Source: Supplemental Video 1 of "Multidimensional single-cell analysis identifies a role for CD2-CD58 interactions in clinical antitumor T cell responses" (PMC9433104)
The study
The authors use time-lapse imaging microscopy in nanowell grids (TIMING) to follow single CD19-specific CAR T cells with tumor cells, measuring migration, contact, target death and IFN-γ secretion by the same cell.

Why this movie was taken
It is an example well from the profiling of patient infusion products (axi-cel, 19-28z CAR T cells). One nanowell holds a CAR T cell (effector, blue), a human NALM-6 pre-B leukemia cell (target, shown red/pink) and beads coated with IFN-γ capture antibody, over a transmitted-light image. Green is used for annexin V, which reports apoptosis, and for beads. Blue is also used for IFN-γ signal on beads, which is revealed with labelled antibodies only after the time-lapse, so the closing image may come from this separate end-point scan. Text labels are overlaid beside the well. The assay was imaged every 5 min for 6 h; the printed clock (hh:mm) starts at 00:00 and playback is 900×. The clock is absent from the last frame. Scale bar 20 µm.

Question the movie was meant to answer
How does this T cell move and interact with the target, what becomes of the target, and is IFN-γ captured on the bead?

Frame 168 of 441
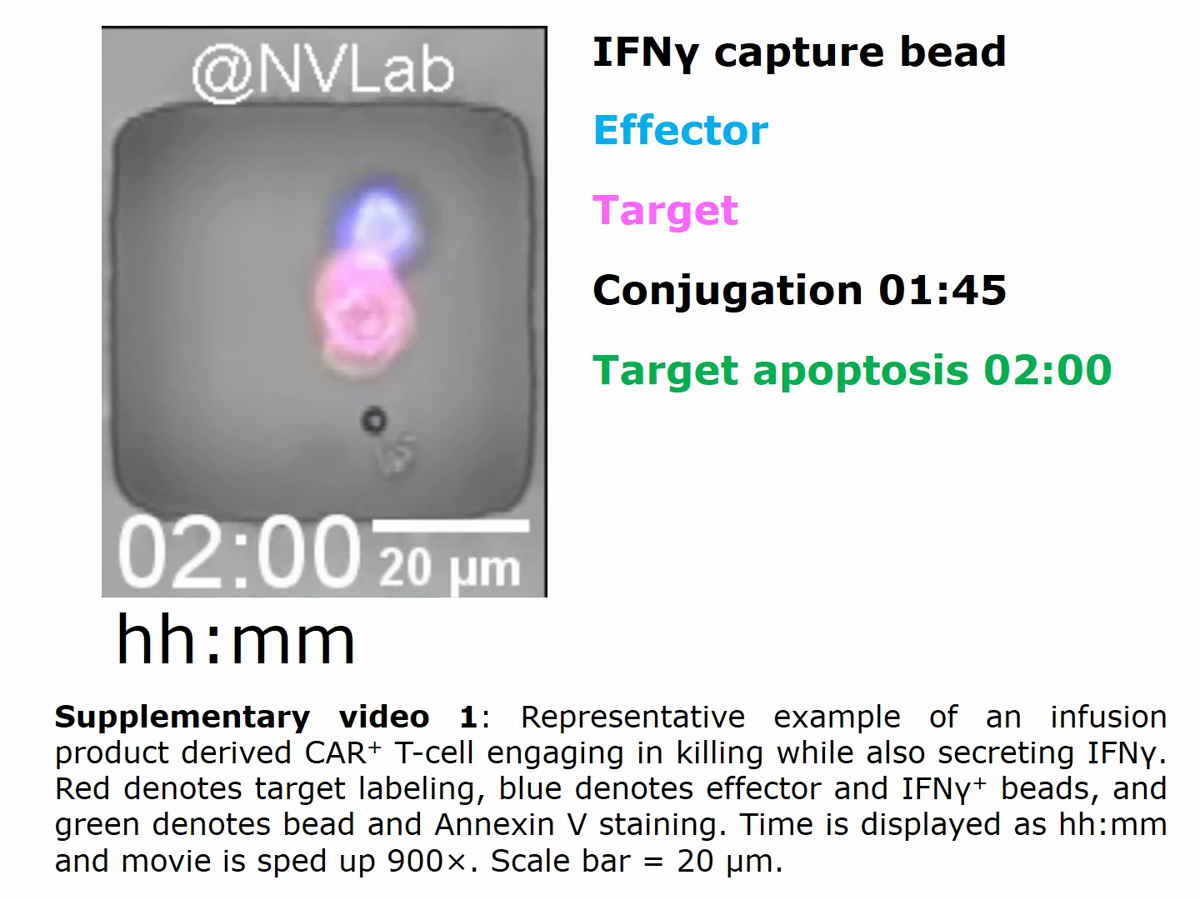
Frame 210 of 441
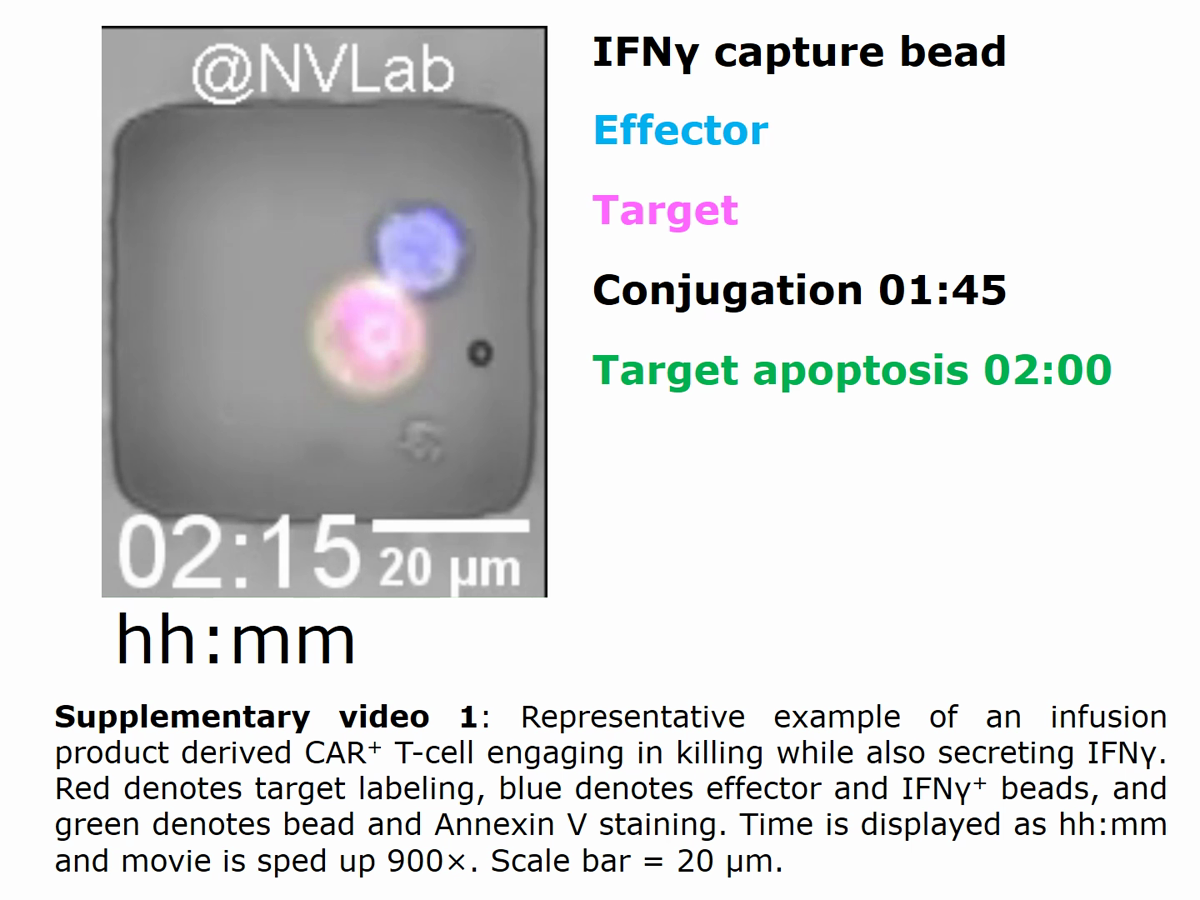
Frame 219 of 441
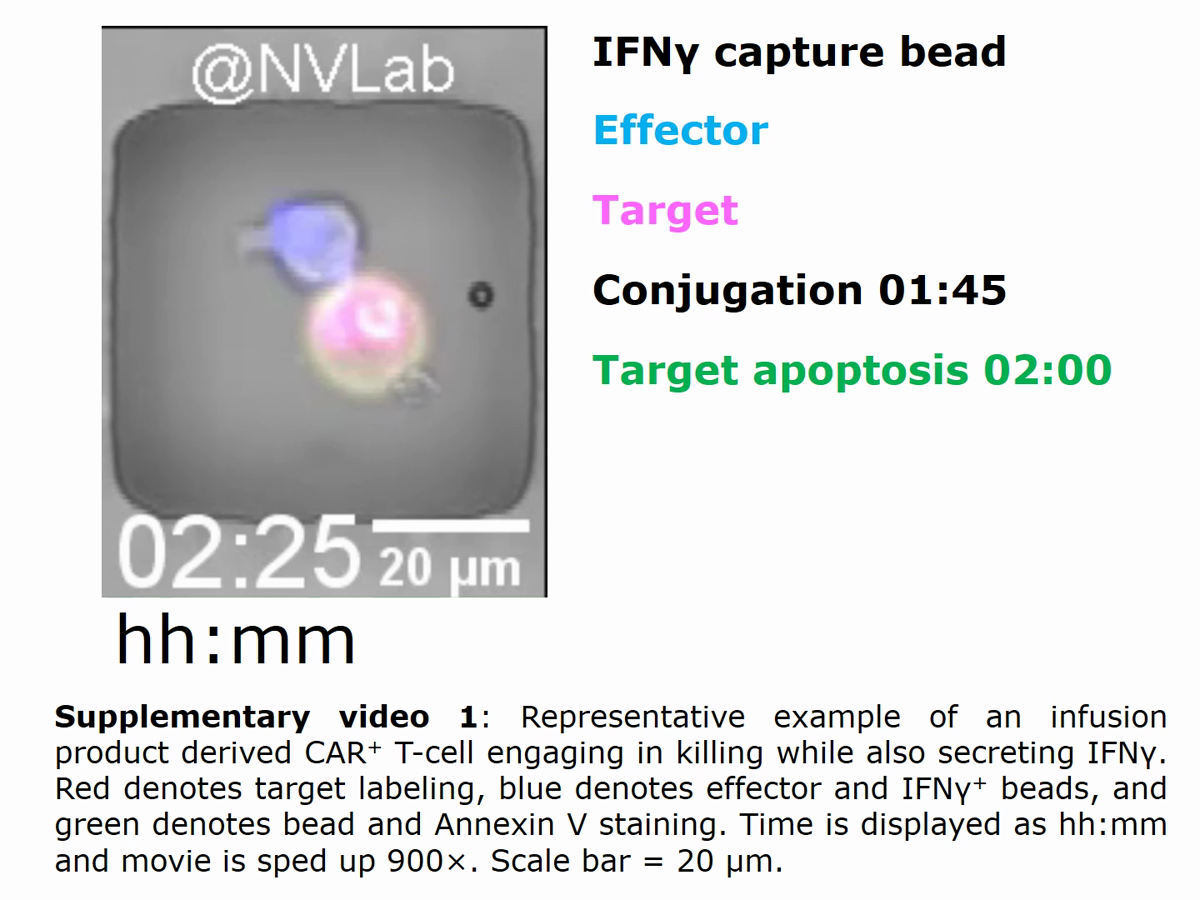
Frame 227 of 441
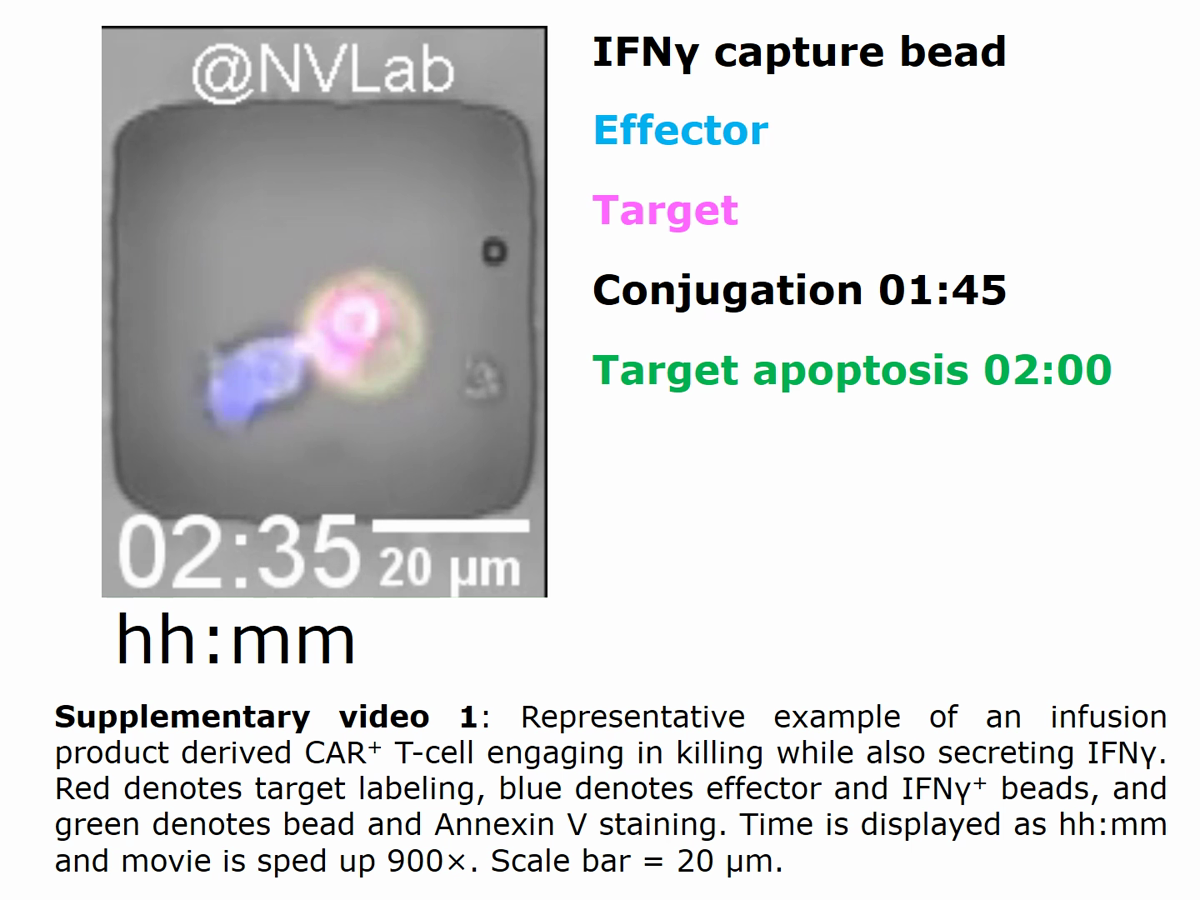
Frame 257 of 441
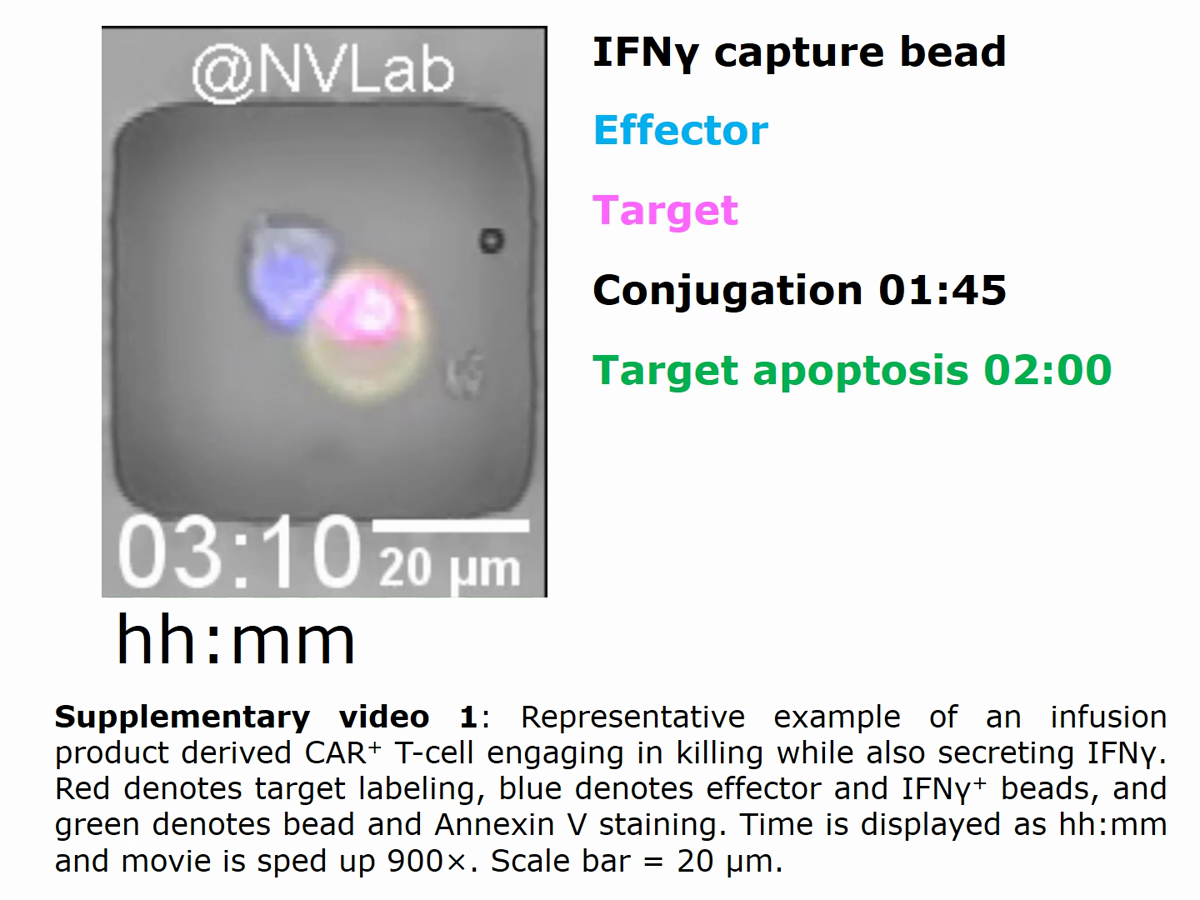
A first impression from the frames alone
The target balloons instead of shrinking, with a transparent annexin V-positive sphere around a condensed core. Seen: the target goes from about 12 µm across to about 15 µm by 02:15 and 16-17 µm by 03:30. Its label condenses into a small bright cap, while the rest becomes a smooth pale sphere with very little transmitted-light contrast. Established: classical apoptosis shrinks cells and makes many small blebs, whereas one large clear balloon around a condensed core is typical of lytic death such as gasdermin pyroptosis or secondary necrosis. Granzyme B/caspase-3 cleavage of gasdermin E by CAR T cells is known in B-leukemia targets. If roughly spherical, volume rises about 2- to 3-fold. Inference: the scored apoptosis may really be a mixed or pyroptosis-like death, or perforin-driven swelling. Annexin V would then also stain inner membrane after permeabilization, so the apoptosis label may hide the death mode. Release of inflammatory contents would matter for cytokine toxicity.

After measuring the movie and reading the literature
Killed leukemia cell balloons rather than shrinks
In this one well, a leukemia cell scored as apoptotic after CAR T cell attack swells over about two hours into a pale, smooth, annexin V-coated balloon 17 µm wide around a compact remnant, which resembles a necrotic form of death already reported for T cell-killed leukemia cells.

First, what is missing: no impermeant dye, caspase readout, z-stack or gasdermin/perforin test exists in this movie, and the one proxy I could run, the annexin profile across the balloon, did not show filling. The mode and cause of death are therefore untested.

What is seen is one cell, 1 of 1 NALM-6 target. It measures 11.7-12.2 µm before contact. The T cell conjugates at 01:45; the target deforms and puts out a pale bleb by 01:55. From 02:00, the frame scored as apoptosis, it grows smoothly: 12.8 µm, 14.4 at 02:15, 15.8 at 02:45, 16.5 at 03:30, plateau near 16.9 µm to 06:00, with a time constant of 34.5 min. Projected area doubles; a 2.8-fold volume rise assumes a sphere. The label gathers into an eccentric core inside a pale annexin-tinted sphere. Stable live size and a sharp bead argue against focus or scaling.

It does not repeat elsewhere in this form. Of three other killed targets, all HBL-1 lines, none outgrows its live size or forms a clear balloon. Video 5 target 1 shrinks from 15.0 to about 10.3-11.2 µm and later re-swells to 15.3-15.5, target 2 stays slightly below its live size, and the video 4 target stays compact and blebbed. So net ballooning is 1 of 4, and re-swelling or ballooning after annexin is 2 of 4, in three wells and two cell backgrounds.

Swelling without sustained shrinkage does not fit simple apoptosis. Mixed death or early secondary necrosis is the best reading (about 65%). A large sealed apoptotic bleb remains a serious rival (about 20%): the outline stays smooth for hours. Pyroptosis is possible but has no specific support; the bright core is PKH26 membrane dye, not a nuclear stain. Loss of the balloon in the end-point scan follows incubation and washing, and proves nothing.

Figure 1B prints this very cell with its balloon and labels it apoptotic. Text and all supplementary legends do not discuss target swelling. Outside, secondary necrosis with volume increase is already reported in NALM-6 killed by CD8 T cells, with necrosis dependent on perforin release (PMC9043813), and DFNA5/GSDME ballooning is established (PMC5216131).

Verdict: a real, measured event of a known kind. What remains is a caution: in this assay 'target apoptosis' means annexin V positivity, and four targets with that label ended in visibly different shapes.

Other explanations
Rivals 2-5 sum with the best reading to 100%; rival 1 is a possible cause nested in it. 1) Gasdermin E pyroptosis as the molecular cause: perhaps 25%. For: GSDME/DFNA5 ballooning is established in other cells (PMC5216131) and CAR T-triggered pyroptosis of B-leukemia is cited in a review (PMC10725489). Against: no molecular evidence here. 2) One large sealed apoptotic bleb around a shrunken body: about 20%. For: eccentric compact core, pale bleb at 01:55, smooth outline for hours, annexin not evenly filling. Against: total outline doubles in area and encloses the core. 3) Primary necrosis, annexin reaching inner leaflet at once: about 8%. For: swelling and annexin start in one frame. Against: bleb and compact core; no late central annexin rise. 4) Flattening without volume gain: about 5%; would need a disc about 6 µm thick at constant volume (inference). Untestable without z. 5) Focus, colour bleed or scaling: about 2%; live diameter is constant within 0.5 µm for 1 h 45 min, and bead and debris stay sharp.

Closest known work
PMC9043813 (opened) is nearest: human CD8 T cells killing NALM-6, imaged singly with a caspase FRET sensor; reports apoptosis, primary necrosis, and secondary necrosis with increased volume. Same target line and swelling; differs in non-CAR T cells and no annexin V, and passages read give no diameter curve. PMC5216131 (opened): DFNA5/GSDME makes apoptotic cells balloon; other cells and triggers. PMC10725489 (opened, review): cites Liu 2020 Sci Immunol on CAR T-triggered GSDME pyroptosis; that primary paper was not found or opened. PMC12401683 (opened): NINJ1 in apoptotic bodies, loosely related. Left as new: only the swelling time course of one CAR T-killed NALM-6 cell.

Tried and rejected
My first draft counted video 5 target 1 as a repeat of the ballooning; measuring its live size (15.0 µm) shows it only regains it, so the claim is withdrawn. The first draft also said the annexin rim/centre ratio evens out from 1.14 to 1.1; it actually rises to 1.36 at 02:55 before falling, and supports neither model. Video 5 target 2: 12.2-13.0 µm live, 11.5-11.7 late: no swelling. Video 4 target: label-threshold diameter 11.0 to 13.3 µm before annexin while label intensity doubled, then 11.7 at the call and 13.1-13.4 after: biased by brightness, not read as swelling; by eye it stays compact and blebbed. First chroma mask overestimated size by about 3 µm. Hough circles were noisy. Balloon loss in the end-point scan was rejected as proof of rupture: incubation and washing intervene.

